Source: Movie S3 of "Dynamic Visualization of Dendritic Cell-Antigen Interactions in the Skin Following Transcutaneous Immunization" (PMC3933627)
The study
The authors apply peptide vaccines to the skin of mice, with or without lipid particles (cubosomes) and microneedles, and use two-photon microscopy in living, anaesthetised animals to examine how skin antigen presenting cells interact with the vaccine.

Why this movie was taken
It shows dermal dendritic cells (DDC) in normal skin, for comparison with treated skin. The mice are CD11c-EYFP transgenics (B6.Cg-Tg(Itgax-EYFP)1Mnz/J), imaged on the lower back after hair removal. Green is EYFP in CD11c+ cells; the paper notes that hair follicles also autofluoresce in green, so not all green need be cells. Blue is collagen (second harmonic signal), which marks the dermis. The right panel is the wide field (scale bar 50 µm); the left panel enlarges the red box (scale bar 20 µm). The printed clock runs from 20 s to 2 min 25 s in the usable frames; the methods state one image stack every 5 min, so the true interval is uncertain.

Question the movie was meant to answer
What do CD11c+ cells in the dermis of normal skin look like, and how do they behave over time?

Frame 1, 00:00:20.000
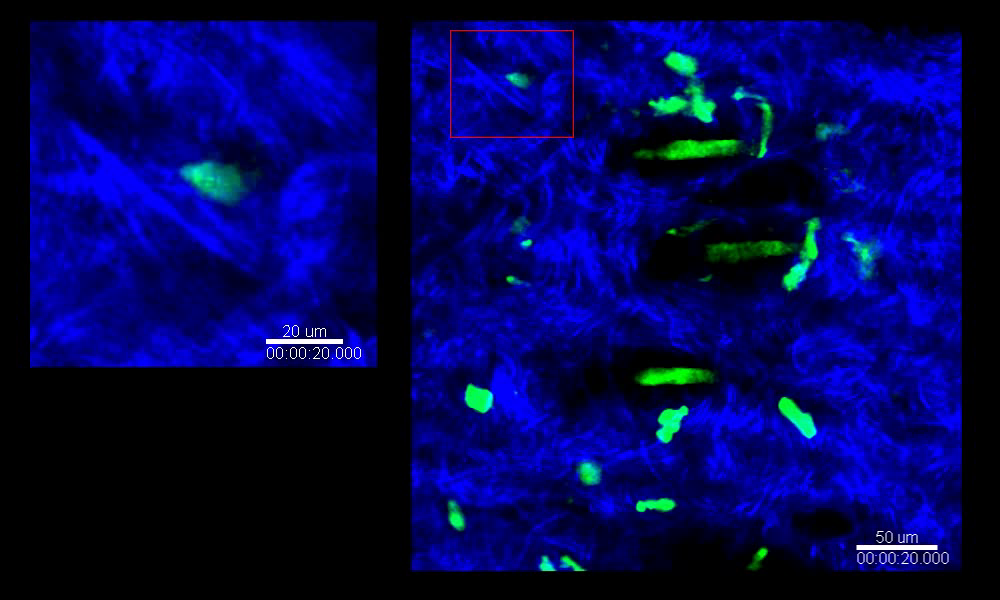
The dermis of resting skin houses dendritic cells, antigen-presenting sentinels that sample the tissue for foreign material and can carry antigen through lymphatics to draining lymph nodes, where they prime T cells. Here EYFP reports activity of the CD11c promoter, which some macrophages also use, so the label alone does not prove dendritic identity. The collagen second harmonic signal places these cells in the dermis, below the epidermal Langerhans cells.

The collagen mesh is interrupted by elongated gaps, most likely obliquely cut hair follicles; the straight rods inside three of them are probably autofluorescent hair shafts. The more irregular bodies are the better candidates for CD11c+ cells: some lie scattered between fibres, while others crowd beside the follicles, a site known in other work to attract antigen-presenting cells.

The enlarged cell is about 18 µm long, compact and tapered, without the long branches typical of Langerhans cells. It sits in a collagen-poor pocket beside a thick bundle, a shape compatible with either crawling or resting. In other intravital studies, many dermal dendritic cells patrol the unchallenged matrix. The coming frames test whether these cells move, probe or stay put, giving the baseline for vaccinated skin.

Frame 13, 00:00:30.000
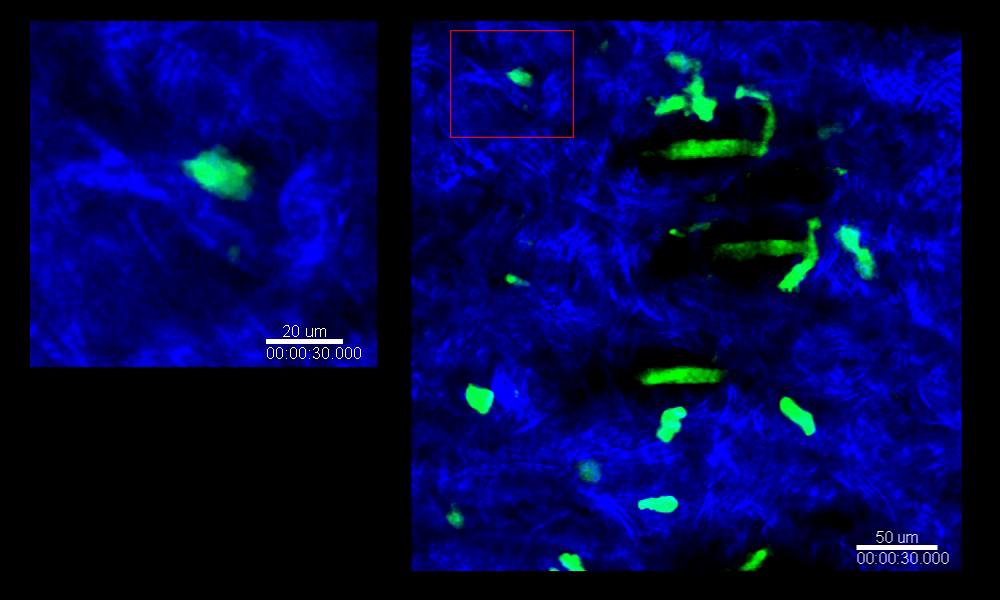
The dermal cells mostly hold their places, and most of the apparent change probably comes from the optical section moving to a different depth. The collagen shows this best: the thick bundle beside the enlarged cell breaks up and new fibres appear, yet collagen does not remodel in seconds. All three putative hair shafts shift several micrometres the same way along their own axes, as tilted hairs would when sliced at another level, which supports their identity as hairs.

The CD11c+ cells brighten or fade without travelling. The enlarged cell and one near the follicles grow brighter while two rounded cells lower in the field dim, so EYFP intensity here probably reports how much of each cell lies in the section, not promoter activity. The cell beside the middle follicle fills out into an elongated body, which could be protrusion but is equally explained by depth.

The compact, unbranched shape I described earlier came from one section and may have missed processes above or below it.

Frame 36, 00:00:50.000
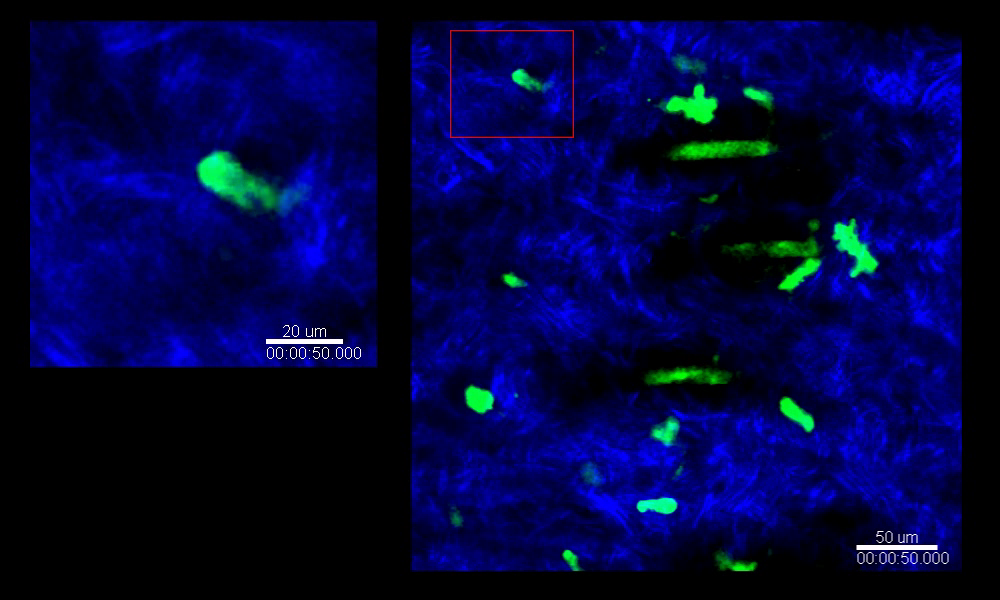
The enlarged CD11c+ cell is probably extending a process through its collagen-poor pocket while its body stays nearly anchored. Its blunt end rounds up and draws in by a few micrometres as the opposite end lengthens step by step toward the neighbouring collagen bundle, taking the cell from about 20 to 25-30 µm. A second, short projection appears beside this process and is gone by the end, as in actin-driven probing where one protrusion wins. Whether the cell will crawl after it is still open.

The cell beside the middle follicle also changes, becoming lobed without leaving its place, while several compact neighbours barely alter. A cell cut by the lower edge of the field shifts its signal about 11 µm along that edge, so it may be moving too. Such uneven behaviour favours real shape change, although the hair shafts still shift, collagen still fades and one rounded cell almost disappears, so depth drift contributes.

Taken literally, the clock implies tip growth of roughly 20-45 µm/min. In mouse ear skin, dermal dendritic cell processes reached toward parasites at about 2.5 µm/min (PMC2583051), so the real interval is probably longer. That weakens my earlier argument that collagen changed within seconds.

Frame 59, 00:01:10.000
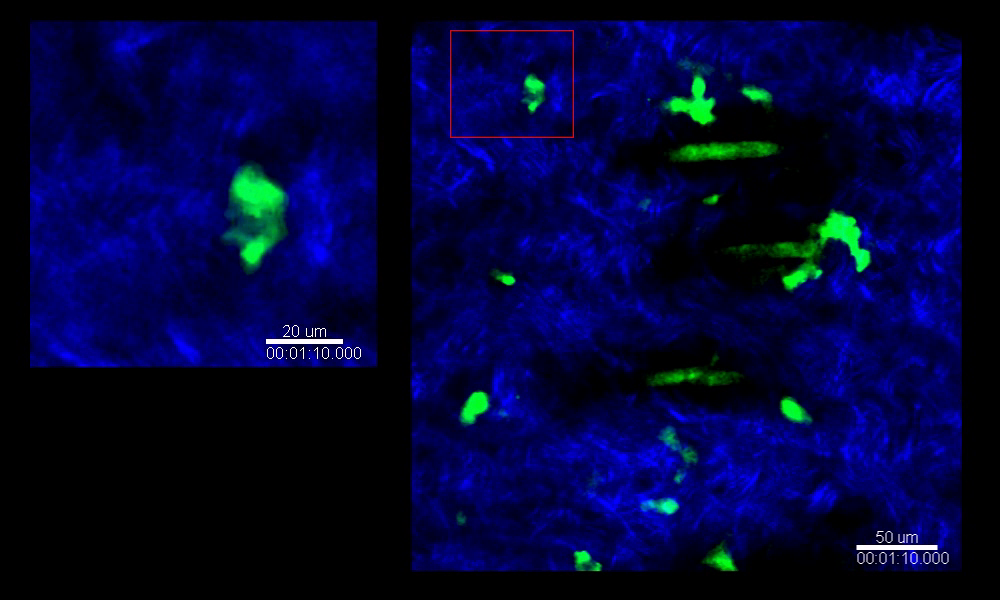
The enlarged CD11c+ cell is now crawling and has turned. Its body first moves about 10 µm toward the bundle by 1:00, while the collagen changes little, so this part is real migration. Meanwhile a faint patch appears a few micrometres off its flank, roughly at right angles to the bundle-directed arm, and joins the body by 1:00. It is probably a new process whose base lay outside the section, though a second cell is not excluded. For a moment the cell is forked; at 1:05 the bundle-directed arm disappears and the new one brightens. In that same step the surrounding collagen pattern changes abruptly and a lower cell loses half its signal, so a depth shift may exaggerate the switch. My earlier "winning" protrusion was probably abandoned, with competing actin-rich fronts and myosin-driven rear retraction as the likely cause. The old blunt rear has drawn in by about 10 µm.

The lobed cell beside the middle follicle arches toward the hair shaft until its signal meets its neighbour's, though contact is unproven. The lower-edge cell shifts another 10 µm, while others mostly reshape in place or fade.

The clock implies about 30 µm/min and one 5 min stack per step about 0.5. The mean in resting ear skin, 3.7 µm/min (PMC2583051), lies between, so neither is established.

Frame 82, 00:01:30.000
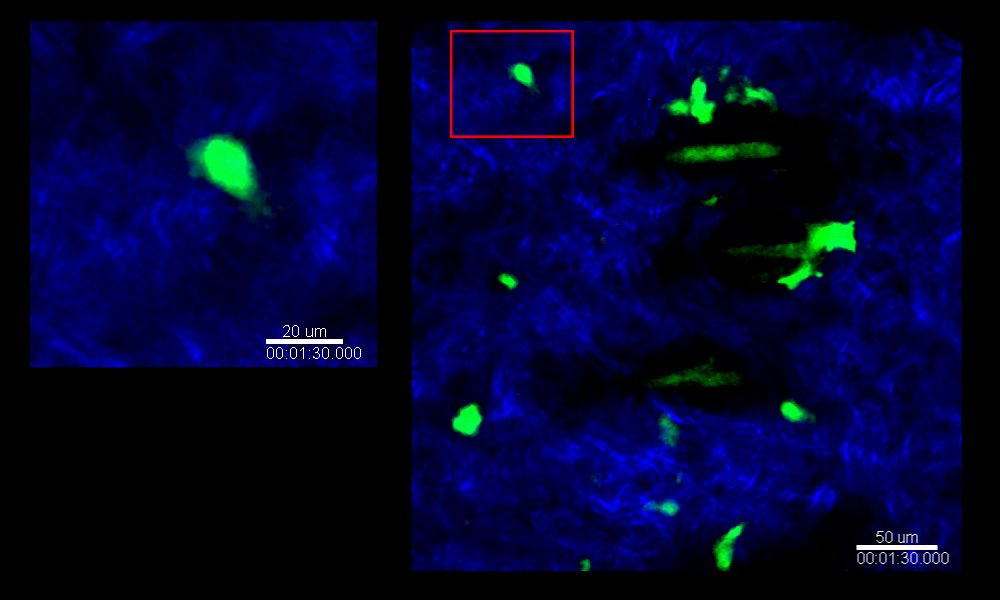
The enlarged CD11c+ cell reverses polarity and crawls away from the collagen bundle. Its far lobe first flattens into a ragged edge about 15 µm wide, like an exploratory lamella, but the opposite end narrows, brightens and takes over as the front. The lobe then thins to a faint tail, leaving a compact teardrop with a new dim lobe at its leading edge. EYFP that fills the cytoplasm would report this as cell contents moving forward, probably squeezed by myosin contraction at the rear, though the tail could also be tilting out of the section. The body shifts about 15 µm while the bundle stays fixed, so this is real migration: roughly 45 µm/min by the clock, or 0.75 at 5 min per step.

Elsewhere, the arched cell beside the middle follicle pulls in its outer arm and stays there as an angular block. One lower cell rounds up and shifts by nearly 10 µm. Small compact cells barely move, so motility differs among cells.

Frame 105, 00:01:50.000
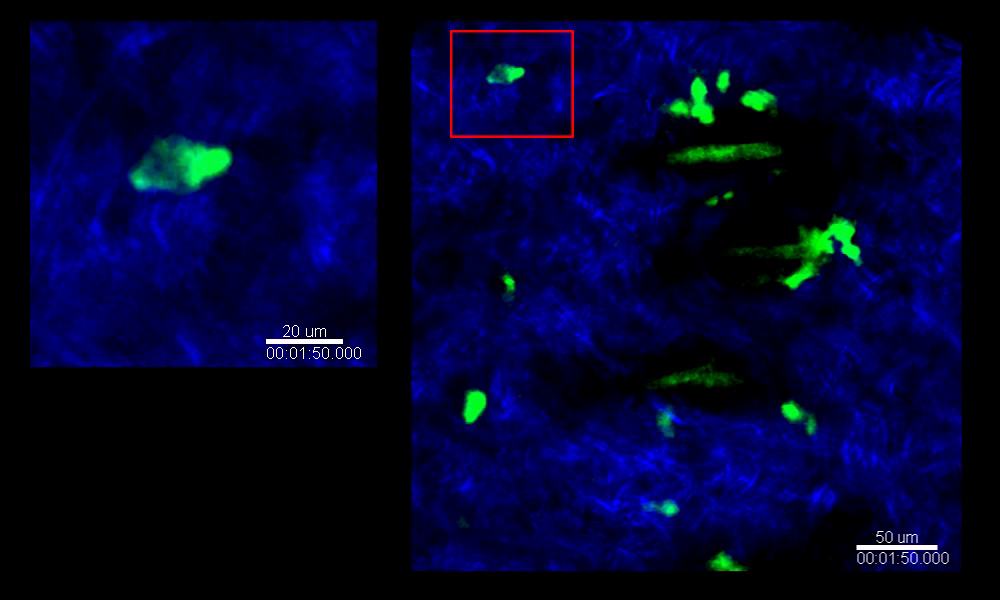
The enlarged CD11c+ cell advances into the dim lobe I noted, so that lobe was a true leading front, and its path bends by roughly 50° from the line of its reversal. The faint tail is drawn in first. The front then spreads into a broad, dim lobe with a brighter tip. It advances about 15 µm while the rear of the body follows by only 5-8 µm, stretching the cell to about 27 µm. Most EYFP stays at the narrow rear, as expected if a thin, probably actin-driven front extends before the bulk cytoplasm is pulled after it, though part of the lobe may lie out of the section. The edge looks two-pronged at 1:45, but the whole tissue jolts for that one stack and then returns, so the prongs may not be a change in the cell.

The rounded cell lower in the dermis reverses as well: it sends one blunt arm back toward where it came from, then its body follows by about 10 µm and compacts. The angular cell beside the middle follicle instead reshapes into a hooked, branched form without leaving, more like local probing. So patrolling and resident behaviours coexist here.

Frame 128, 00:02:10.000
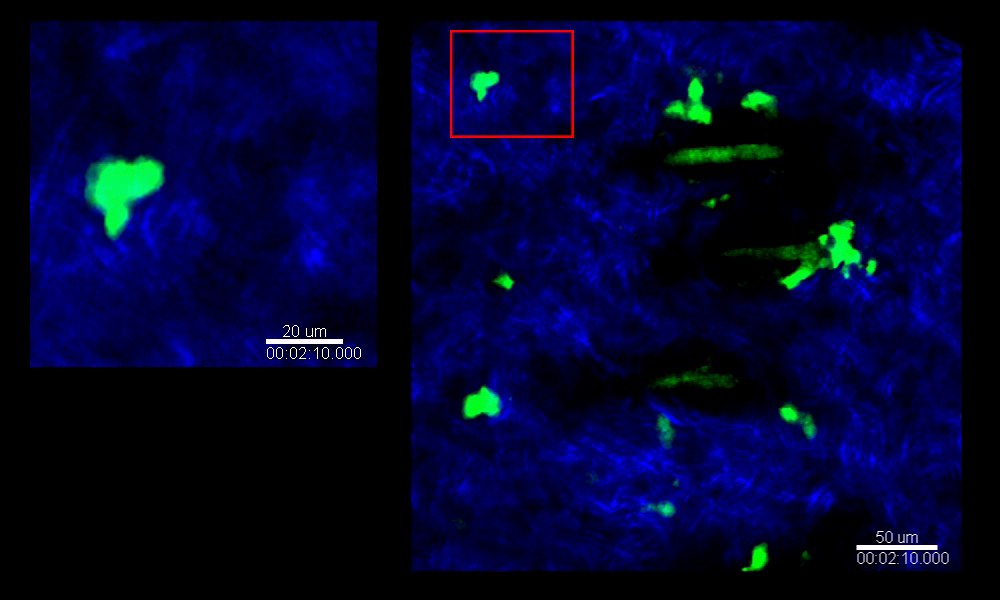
The enlarged CD11c+ cell completes its crawling step, then starts to turn. Its front gains about 6 µm, stretching the cell to just over 30 µm with EYFP bright at both ends, then slows. The bulk of the EYFP shifts from rear to front by 2:00, and the rear draws in by about 6 µm at the same time. After a pause the rear snaps in by another 9 µm, leaving a compact body. This supports my reading that the thin front leads, with cytoplasm and rear following, probably driven by myosin contraction at the rear. Between the two retractions a spike sprouts sideways from the front, then grows to about 10 µm along short curved fibres. The collagen changes little from stack to stack, so this is probably a new protrusion rather than drift; whether it will steer the cell is still open.

The cell at the lower edge of the field stretches into a crescent about 30 µm long, then gathers at its far end, shifting about 20 µm back to where it was at the start. It is partly cut off by the field edge, but is probably also migrating. The rounded cell that moved earlier holds one end in place and pushes the other out by about 10 µm. The cell beside the middle follicle stays put but becomes more lobed; a small detached spot could be a fragment or a process linked outside the section.

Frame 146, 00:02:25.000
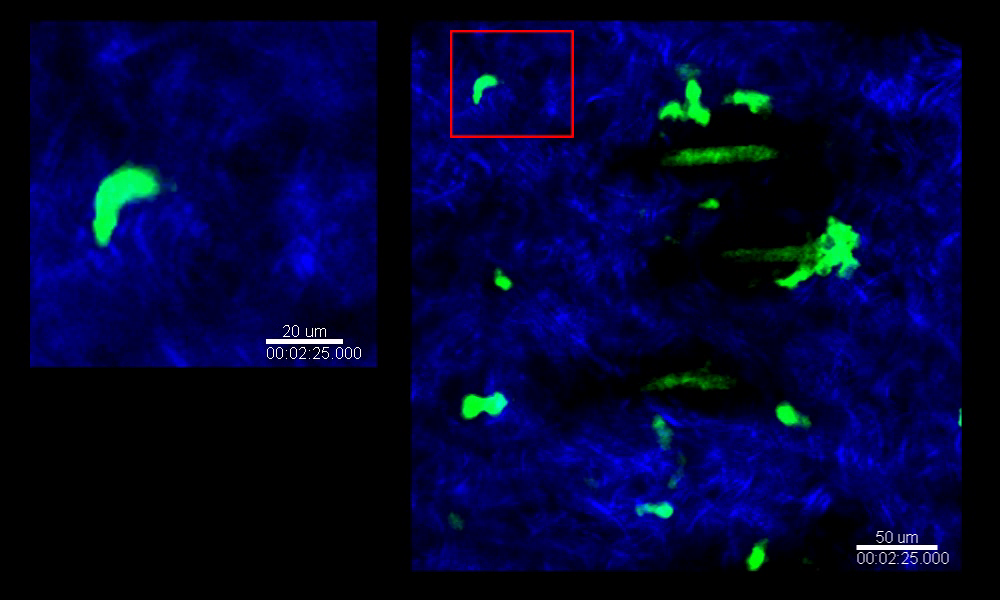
The enlarged CD11c+ cell tries the sideways spike but does not commit to it. Over the first two clock steps the spike thickens and gains about 5 µm, so cytoplasm enters it and the cell becomes a 25 µm bent body. Its tip then withdraws by 3-4 µm, the outer shoulder rounds off, and EYFP fills the arm at right angles to it. The cell ends as a crescent with a faint fleck beyond that arm, possibly a new thin process. So the spike has not yet steered the cell; two actin-driven fronts are probably competing again.

The cell beside the middle follicle draws its lobes into one ragged mass. The detached spot merges with it, favouring a linked process over a fragment. The hair shafts and a dimmed lower cell brighten again, so a small depth shift may add to this filling-in. The cell lower in the dermis keeps lengthening, then pinches into a dumbbell about 30 µm long. It could be squeezing through matrix, but its visible area is over half as large again as at 1:50, so more of the cell, or a second touching cell, may have entered the section. The lower-edge cell pulls in its tail, while the small compact cell barely moves.

At this baseline, crawling and probing cells coexist with stationary ones.

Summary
In resting dermis, CD11c+ cells occupy a collagen mesh pierced by hair follicles, and as antigen-presenting cells they probably sample it. EYFP shows their cytoplasm, not antigen uptake. Depth drift confounds shape changes mainly in the first steps, abruptly at 1:05 and for one stack at 1:45. The enlarged cell moves by extending and retracting processes: it reaches toward a collagen bundle (50 s), moves that way, probably abandons that arm and turns (1:10), and reverses by 1:30. By 1:50 a broad, dim front extends while most EYFP stays behind. The cell contents follow by 2:00 and the rear draws in by two steps, at 2:00 and 2:10, probably through actin-driven protrusion and myosin contraction. It ends as a crescent after a sideways spike only partly wins (2:25). Its net shift is about 24 µm, against a path of nearly 70 µm.

The cell beside the middle follicle reshapes repeatedly but stays there. A rounded cell lower down moves, returns near its start and becomes a dumbbell. A cell cut by the lower field edge shifts about 20 µm away and back. Compact cells barely move. Speeds remain uncertain: the path equals about 33 µm/min by the clock or 0.55 at 5 min per step, while resting ear dermal dendritic cells average 3.7 (PMC2583051).

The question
The movie answers this partly. CD11c+ cells in normal dermis are mostly compact, rounded or elongated, about 10-35 µm long, and some are lobed. They are scattered through the collagen or gathered near follicles (20 s, 50 s). Their behaviour is mixed: the enlarged cell crawls and changes direction (1:10 to 2:25), the cell beside the middle follicle reshapes in place (50 s, 1:30, 1:50, 2:25), and small compact cells hardly move. Crawling is best supported after 1:10, when successive stacks show nearly the same collagen except at 1:45. Reliable speeds, full three-dimensional shapes and cell identity remain unresolved. Without treated skin here, the movie cannot show what vaccination changes.

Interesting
1. The enlarged cell switches fronts repeatedly. This could be a local search without a strong chemotactic gradient: in ear skin, blocking Gαi-coupled receptors left dermal dendritic cells moving back and forth in place (PMC2583051). I am confident of the reversal, but not of its cause. Tracking many cells in timed stacks, with an F-actin reporter and myosin or chemokine-receptor inhibition, would test it.

2. The cell beside the middle follicle reshapes without leaving, and its signal meets a neighbour's. The follicle could provide retention signals or a site for cell contact. Staying there is clear; contact is only possible, because sections can overlap. Finer z-stacks with two-colour mosaic labelling would test contact, and blocking follicle-derived chemokines would test retention.

3. Motile and nearly immobile CD11c+ cells coexist. They could be different types, such as dendritic cells and macrophages, or one type in different states; a danger signal (LPS) immobilised many dermal dendritic cells in ear skin (PMC2583051), so irritation from hair removal is one possibility. The difference is fairly sure over this short movie; its basis is a guess. Longer tracking followed by staining the same cells for CD64, MerTK and CD26 would separate these possibilities.

